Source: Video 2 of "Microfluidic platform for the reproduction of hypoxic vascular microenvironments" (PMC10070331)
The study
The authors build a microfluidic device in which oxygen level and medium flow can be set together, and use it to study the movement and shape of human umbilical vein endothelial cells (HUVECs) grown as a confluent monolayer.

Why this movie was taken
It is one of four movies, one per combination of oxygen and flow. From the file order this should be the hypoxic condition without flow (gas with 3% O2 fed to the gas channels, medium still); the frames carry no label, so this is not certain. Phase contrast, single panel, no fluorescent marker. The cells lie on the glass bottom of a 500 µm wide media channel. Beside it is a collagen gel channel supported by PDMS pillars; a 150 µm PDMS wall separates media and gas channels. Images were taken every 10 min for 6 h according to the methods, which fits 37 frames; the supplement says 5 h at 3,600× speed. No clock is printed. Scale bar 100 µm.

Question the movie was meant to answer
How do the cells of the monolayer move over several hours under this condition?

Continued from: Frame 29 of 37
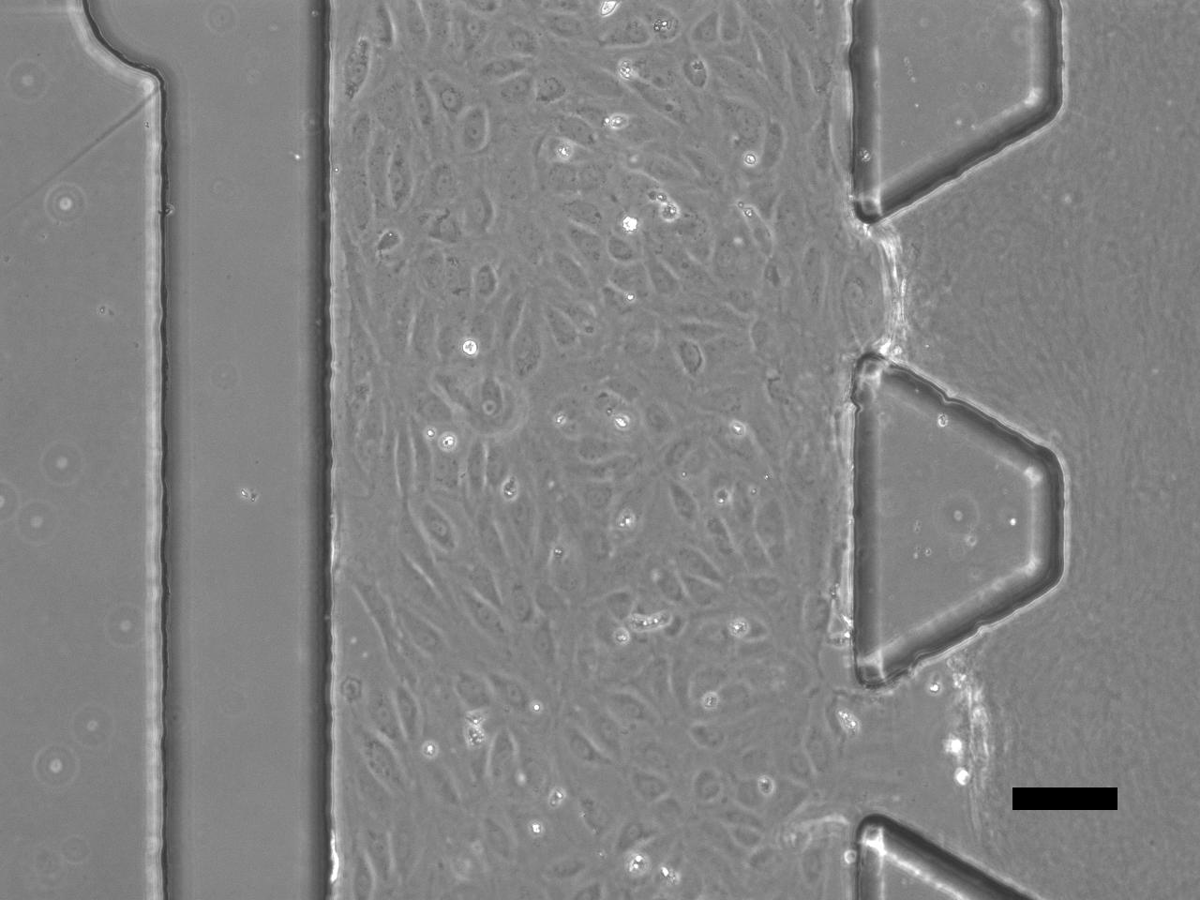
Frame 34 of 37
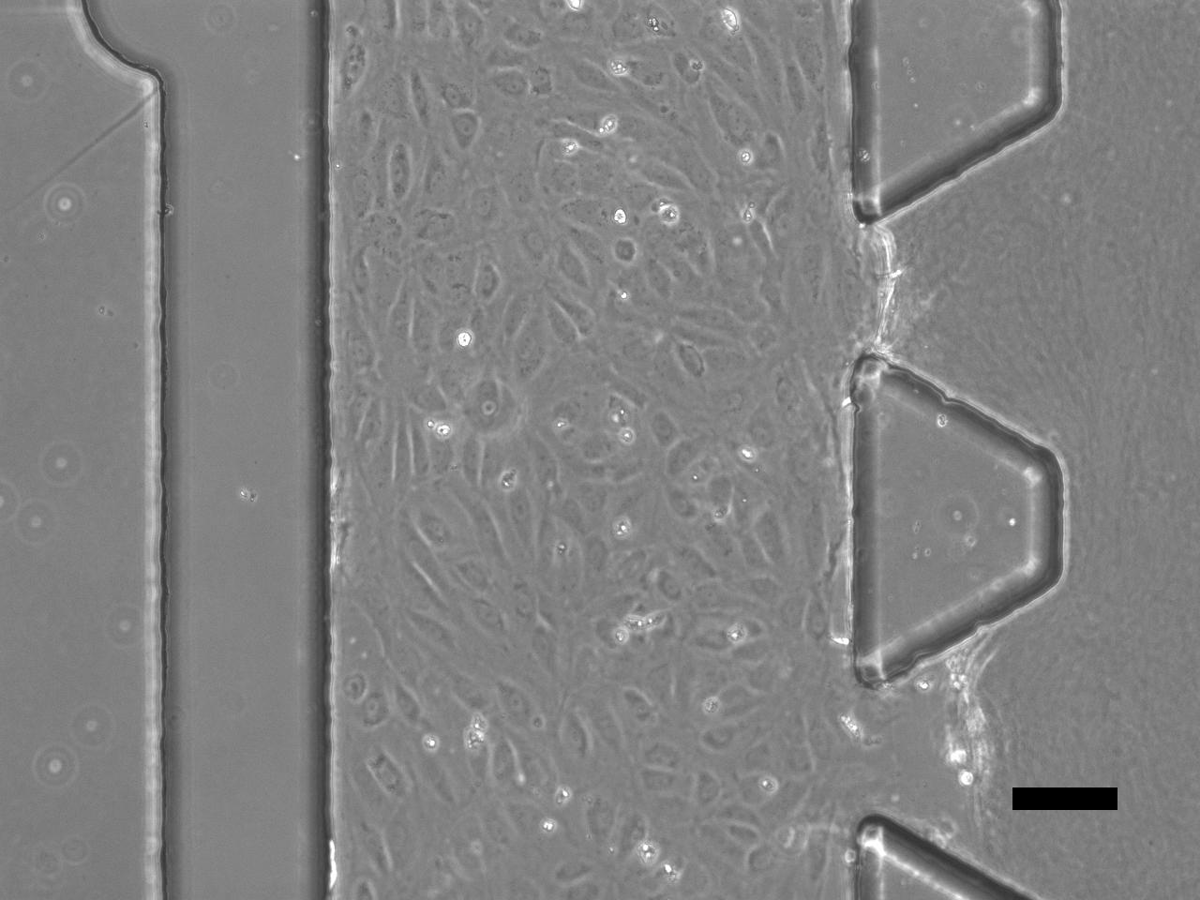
The endothelial sheet stays closed around its dead or dying cells and takes in two probable new ones. Both bodies left by the recent suspected deaths persist without producing daughters, and the one nearer the upper pillar has shrunk further, strengthening apoptosis over mitosis. No hole remains beneath them, so neighbours have probably spread or been drawn together over the vacated space. Near the upper pillar, the two cells from the probable division both survive: the lower one spreads flat, the upper one stays a narrow spindle, and their centres draw apart to about 65 µm. That persistence supports division over death.

The wall lane still creeps along the PDMS toward the upper-pillar end, at about 2-6 µm/h, while most bodies elsewhere move 10 µm or less in mixed directions, one right of mid-channel almost 30 µm. The pace has not clearly changed. Right of mid-channel, a cell beneath a small refractile body develops bright, uneven edges about 30 min in and then keeps a curved outline, perhaps by ruffling or partly retracting. The broad, flat cell remains anchored.

At the upper gel opening, the lining narrows and fine strands fan into the collagen near the lower pillar corner. Midway along the lining, a separate bright point juts 10-15 µm into the gel by the last frame. It could be a lining cell's protrusion or collagen fibres pulled taut by contraction; no cell body visibly advances, so sprouting is unproven.

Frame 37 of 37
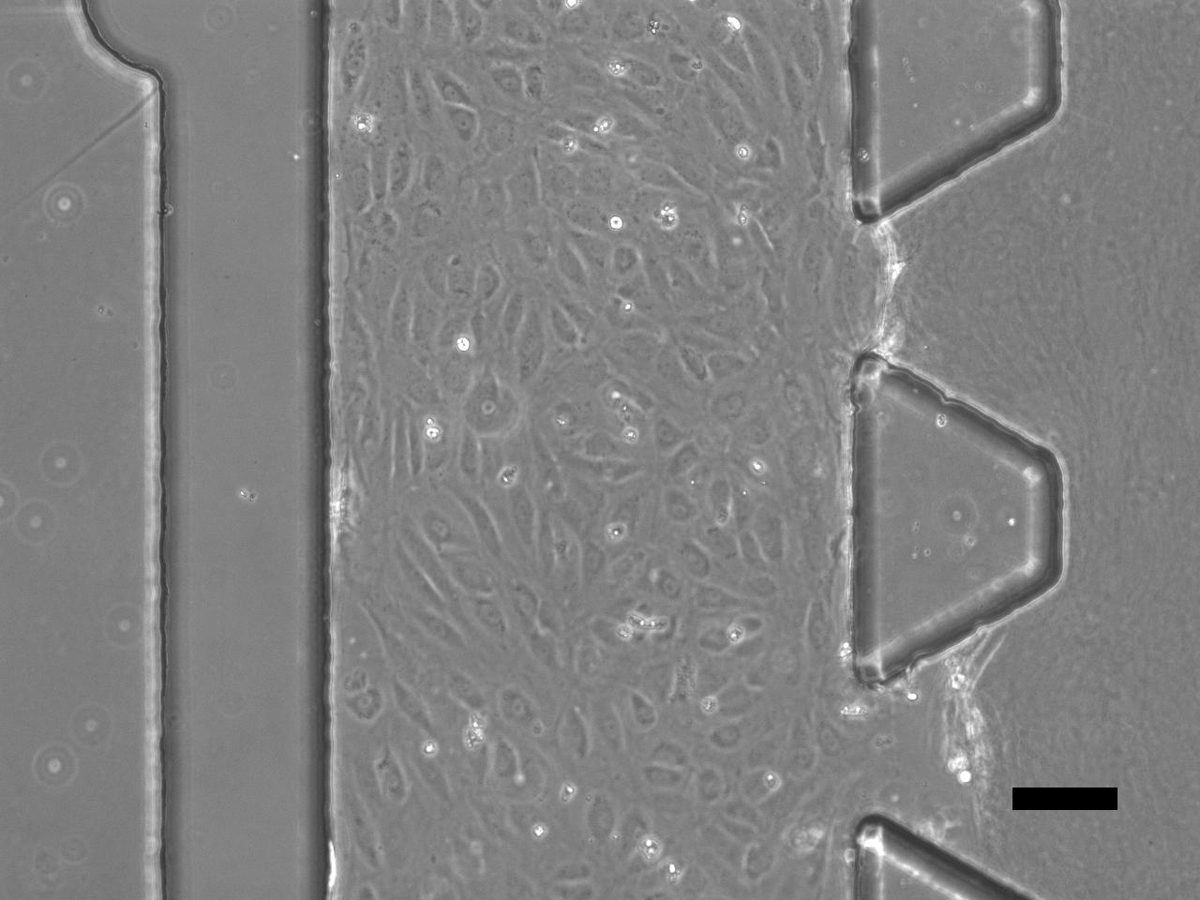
Another endothelial cell probably dies at the edge of the sheet while the rest keep shuffling. Near the upper PDMS wall, a cell turns granular within 10 min, then rounds into a bright, compact body over the next 20. This repeats the sequence of the earlier suspected deaths, and no gap opens around it. In the last frame a second cell, low in mid-channel, becomes granular too; its fate is unknown.

Cells clinging to the boundaries pull in. Halfway along the PDMS wall, a cell layer bunches into a thick, bright, dark-edged band about 100 µm long, and cells lining the middle pillar's face draw in against it, both probably by contracting. In the upper opening, the fanned strands become less distinct as material gathers at the pillar corner. The bright point midway along the lining, however, thickens into a spur 20-25 µm long pointing into the collagen, then is blunter but still present. It fits a short cellular protrusion or a fibre bundle under tension; without an advancing cell body it is not yet a sprout.

Refractile bodies elsewhere shift mostly less than 10 µm in mixed directions, and the broad, flat cell still holds its place. Over the whole movie, the cells move slowly and mostly locally, apart from the lane that creeps along the PDMS wall, without clearly speeding up. Whether oxygen matters needs the other conditions.

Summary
Endothelial cells keep a vessel-like sheet almost closed while they crawl: each pulls on the glass and its neighbours, and VE-cadherin junctions presumably remodel fast enough to hold. Times assume 10 min per frame.

From 0 to about 230 min, the cells rearrange locally mid-channel, while a lane about 100 µm wide creeps along the PDMS wall. Smooth, rimmed patches a few tens of micrometres long, probably small openings, appear at the wall and left of mid-channel and later close. A broad, flat cell stays in place. One cell compacts by about 130 min, then stays attached, suggesting reversible contraction. A thin spindle comes loose and rounds into a small bright body (130-160 min). At the upper gel opening, processes fan out and retract, and a bright body behind the lining (50-220 min) is later no longer distinct.

Between about 230 and 280 min, two cells turn granular, round up and shrink, probably by apoptosis, and a spindle-shaped cell probably divides, leaving two cells that move apart. A third suspected death follows near the PDMS wall by 360 min. No hole opens around the three. Late on, a spur 20-25 µm long points from the lining into the collagen, but no cell body clearly invades.

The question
The cells move slowly: comparing successive frames across the sheet gives a median near 6 µm/h, steady throughout, and about 5 µm/h net over 50 min. Mid-channel, motion is correlated only over about 30-60 µm, roughly a cell or two, and has no shared heading. Beside the PDMS wall, cells keep moving toward the upper-pillar end at about 2-8 µm/h, and two bodies there end 40-50 µm from their start (frames 1, 9, 19, 29, 37). Cell orientation does not change.

The movie answers the question well for the kind of motion, but individual cells were not tracked. The condition is inferred from file order. The movie presumed to be normoxic without flow gives nearly the same median (about 6 µm/h), and its cells also stream along the PDMS wall. This pair therefore shows no clear effect of low oxygen, but one field per condition cannot exclude one. Related work with many devices found faster HUVEC migration at 1, 4 and 6% oxygen but not at 2% (PMC8475594).

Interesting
First, the wall lane moves together while the middle does not (frames 4-37). A straight edge probably orients cells, and oriented neighbours then travel together; grooved surfaces produce streams in endothelial sheets in a related way (PMC9120158). I am confident of the motion, and fairly confident it is not a hypoxic response because the other still movie shows it. Varying channel width and blocking VE-cadherin would test how orientation and junctions contribute.

Second, suspected deaths and a probable division occur close together late on and leave no hole (frames 24-37). Neighbours may seal around dying cells and so protect the barrier, while hypoxia or nutrient depletion could promote death. Confidence in death and division is moderate to good; in their cause, low. A live caspase-3/7 reporter with labelled DNA, actin and VE-cadherin, in all four conditions, would show mechanism and rate.

Third, the lining across the upper gel opening protrudes, retracts and narrows, then forms a lasting spur into the collagen (frames 9-37). It could be an early protrusion or collagen under tension. Confidence is good that the spur exists, low for its identity. Confocal reflection imaging of collagen with labelled actin, with and without blebbistatin, would distinguish them.

